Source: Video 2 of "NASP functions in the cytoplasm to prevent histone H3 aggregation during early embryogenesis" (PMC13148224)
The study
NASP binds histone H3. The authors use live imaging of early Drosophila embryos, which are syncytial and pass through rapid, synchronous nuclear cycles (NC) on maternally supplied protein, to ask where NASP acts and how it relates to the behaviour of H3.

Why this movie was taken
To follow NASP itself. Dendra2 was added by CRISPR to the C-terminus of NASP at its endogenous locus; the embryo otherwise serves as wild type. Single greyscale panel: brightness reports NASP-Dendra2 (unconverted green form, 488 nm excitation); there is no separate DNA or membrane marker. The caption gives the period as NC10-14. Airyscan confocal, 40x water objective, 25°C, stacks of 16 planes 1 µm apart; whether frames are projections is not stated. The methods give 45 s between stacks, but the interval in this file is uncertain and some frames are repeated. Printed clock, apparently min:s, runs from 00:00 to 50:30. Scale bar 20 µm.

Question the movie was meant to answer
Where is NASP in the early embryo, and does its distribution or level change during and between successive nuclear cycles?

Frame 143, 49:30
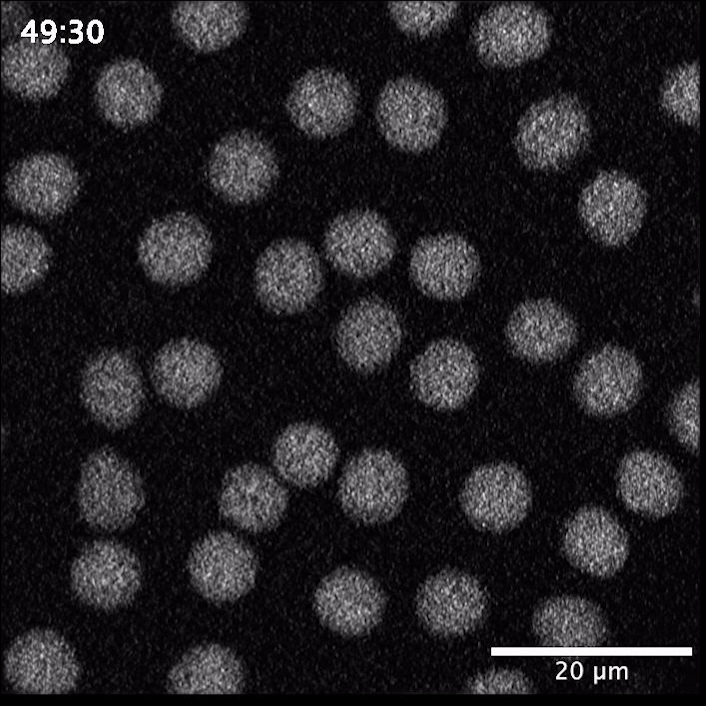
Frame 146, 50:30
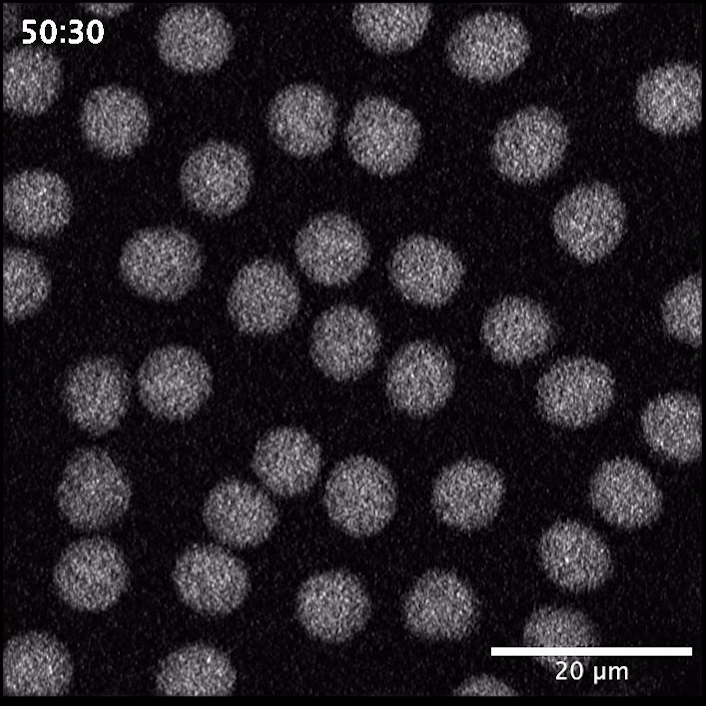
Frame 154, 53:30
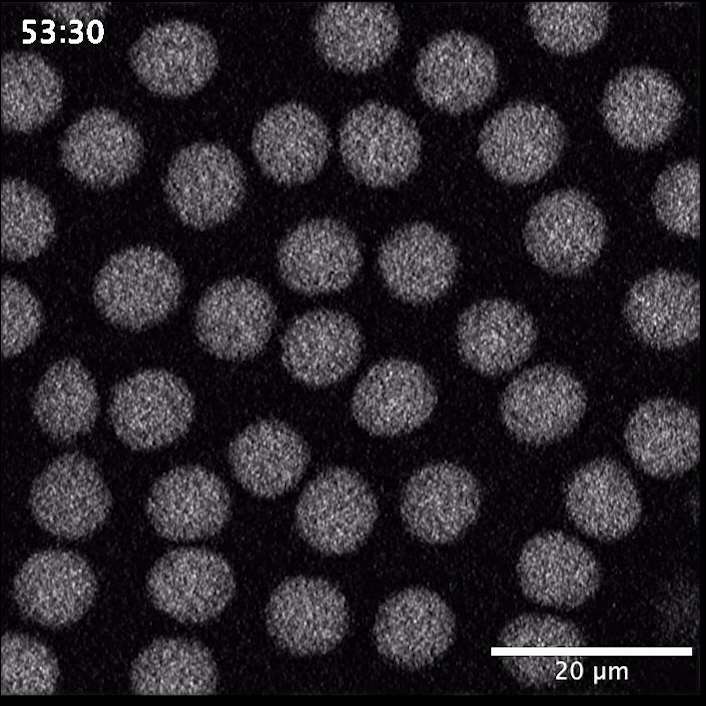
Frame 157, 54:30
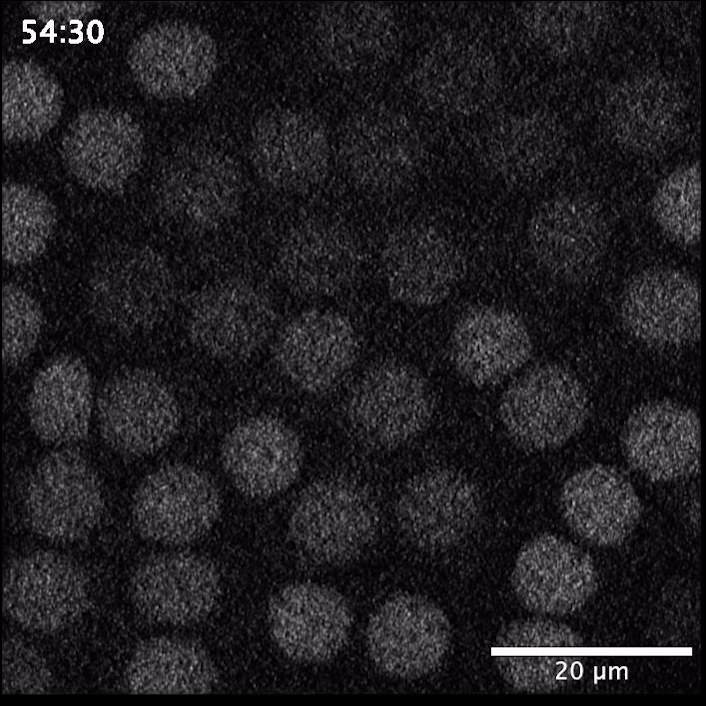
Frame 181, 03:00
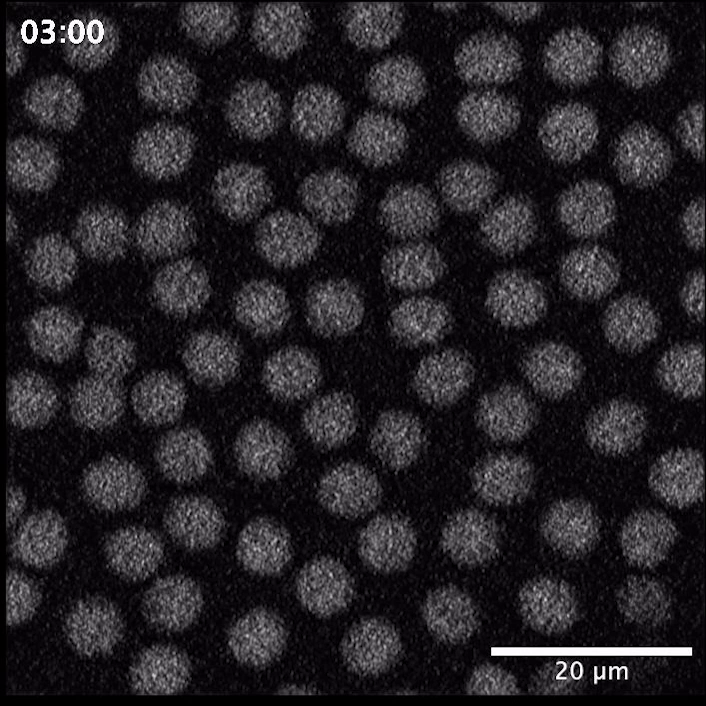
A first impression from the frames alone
Nuclei that hold NASP longest at NC12 mitotic entry look like the smaller nuclei of the field. Seen: at 54:30 several well-filled nuclei sit among nearly empty ones. Traced back to 53:30, before release, several of these late releasers look smaller than neighbours that empty first: the small oval nucleus at the left edge, two small central nuclei and one toward the lower right. In the close-up, the two nuclei that stay bright are also slightly narrower than those that fade. Inference: a nucleus that re-formed late or imported slowly may finish S phase later or reach its Cdk1 threshold later, so growth and envelope opening would be linked nucleus by nucleus on top of the field-wide wave. The notes describe the patchiness but not what predicts it. The size differences are small, were judged by eye, and could partly reflect depth.

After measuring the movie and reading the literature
Smaller nuclei kept NASP longer, one division
In one fly embryo, at one of four divisions filmed, nuclei that were slightly smaller had lost less of their NASP protein than larger neighbours in the single image taken while the nuclei were emptying; the cause is untested.

What cannot be tested comes first. The movie has no 3D volumes, no second NASP embryo, no envelope, Cdk1 or replication marker, and about 45 s between distinct images. Release at NC12 is caught partway in one image, 157.

In that image the first reader's impression is right. A wave crosses the field and a smooth surface explains about two thirds of the retention. On top of it, smaller nuclei held more NASP: rho -0.68 over 33 nuclei, -0.65 after removing the surface. Compared with their neighbours, 27 of 33 nuclei follow the rule; against the surface, 26 of 33, though only 7 of the 11 smallest do. Edge nuclei and the odd oval nucleus do not create it, and area measured minutes earlier gives the same answer. But after trend removal the image before shows nothing (-0.13), and the image after depends on the single oval nucleus (-0.15 without it).

Other cycles are weak. NC10 has no relation. NC11 and NC13 have almost none in raw data and agree in sign only after a quadratic correction. The H3.2 movie does not repeat it. So the claim is one embryo, one cycle.

Cause is open. Small and large nuclei filled to nearly the same NASP concentration on nearly the same schedule, and early filling time does not predict release. That argues against late formation, but late releasers tended to be dimmer at the first measured frame (p=0.07), so it is not excluded. NASP concentration late in interphase also relates to retention (rho -0.45), alongside size, which keeps its own effect (-0.62). Crowding does not matter. Simple leakage would empty small nuclei first, and small nuclei catch up by the next image, which favours a delay; near-background signal makes this weak.

The source paper says NASP disperses at envelope breakdown and averages over embryos; Figs 1, 2, 3, S1 and S2 show no per-nucleus timing by size. The nearest opened paper shows in frog extract that nuclei pace mitosis and that nuclear import load marks the pacemaker better than size. A size link among neighbouring fly nuclei was not found in a limited open-access search, but it would be a new case of that principle.

Verdict: observation confirmed for one moment of NC12; mechanism cannot be told. Several embryos at 5 s intervals, with 3D volume and a lamin or Cdk1 reporter, would decide.

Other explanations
1. Single-cycle peculiarity or chance alignment, 0.25.
FOR: NC10 rho +0.37 (p=0.29, n=10). NC11 raw rho -0.14 and -0.19 (n=16); quadratic-partial -0.48 (p=0.06) and -0.76 (p=6e-4), but six trend terms on 16 nuclei, and only -0.08/-0.51 after a linear trend. NC13 raw -0.05 to -0.14 (n=62), linear-partial not significant; quadratic-partial -0.26 (p=0.04) at 216, -0.40 (p=0.001) at 217; interior only -0.21 (p=0.14) and -0.31 (p=0.03). With single-frame area NC13 gave +0.37 (p=0.003) at frame 216. V1 does not repeat it.
AGAINST: strong inside NC12.

2. Position in the wave, 0.1. FOR: quadratic surface takes 66% of retention variance; area correlates with y (-0.35). AGAINST: survives trend and neighbour tests; residual Moran -0.03.

3. Depth or optical section, 0.1. FOR: no 3D data. AGAINST: area unrelated to brightness (rho 0.03), interior nuclei give the same result.

4. Same opening time, different emptying (opening number or area), 0.1. AGAINST: uniform leakage should empty small nuclei first (inference); catch-up by 159. Not excluded at 45 s.

5. Late formation or slow filling as main cause, 0.05: mixed evidence, see best explanation.

6. Onset swelling making early nuclei look large, <0.03: area minutes earlier already predicts.

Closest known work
NEAREST: PMC7314552 (opened by passages). In Xenopus extract nuclei act as mitotic pacemakers; total nuclear GFP-NLS indicated pacemaker location better than nuclear size; import inhibition gave smaller nuclei and longer periods. Same: larger nuclear load goes with earlier mitosis. Differs: extract, wave origins. Left as new: a size-retention relation among neighbouring nuclei in one wild-type fly embryo at one cycle.

PMC12678481 (opened by passages): fly embryos; local nuclear density in shackleton mutants alters nuclear size and H3 import, and cell-cycle state controls H3.3 use. Differs: mutant density gradient; no per-nucleus breakdown timing in the passages seen.

PMC9259616 (opened by passages): cricket cycle length varies with local density; says all D. melanogaster nuclei within a cycle share a period.

PMC3813724 (opened by passages): fly mitotic wavefronts; no size relation seen. PMC7755385 (opened, no match for size terms; abstract): nucleus as pacemaker. PMC5374399 (opened, no match for timing terms): nuclear size and ploidy in fly embryos. PMC7948514 (abstract only): replication forks delay envelope breakdown in extract.

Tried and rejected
- Local spacing as predictor: no (rho -0.10). Eccentricity: no (0.15).
- Early filling time: not predictive of release (n=19), though it rose with area (linear-partial 0.46, p=0.045), i.e. smaller nuclei reached the level slightly earlier, opposite to the slow-filling idea.
- My own earlier reading that concentration is irrelevant: withdrawn.
- V1: condensation texture rose with area at NC12 frame 156 (rho 0.51, p=0.004; partial 0.37, p=0.04), not at 154, 157 or 159. NC13 texture partials were opposite at 206 (-0.32, p=0.02) and 209 (-0.35, p=0.01). Disk retention rose with area at NC12 159 and NC13 209-213 in some tests; H3 stays on chromatin, so this is not a release readout. Many tests, noisy segmentation: no repeat.
- Single-frame NC13 area was affected by compressed shapes; eight-frame averages used instead.
- Technical failures with no weight: checks, the V1 part of 26, the tercile part of 12 (redone in 33).

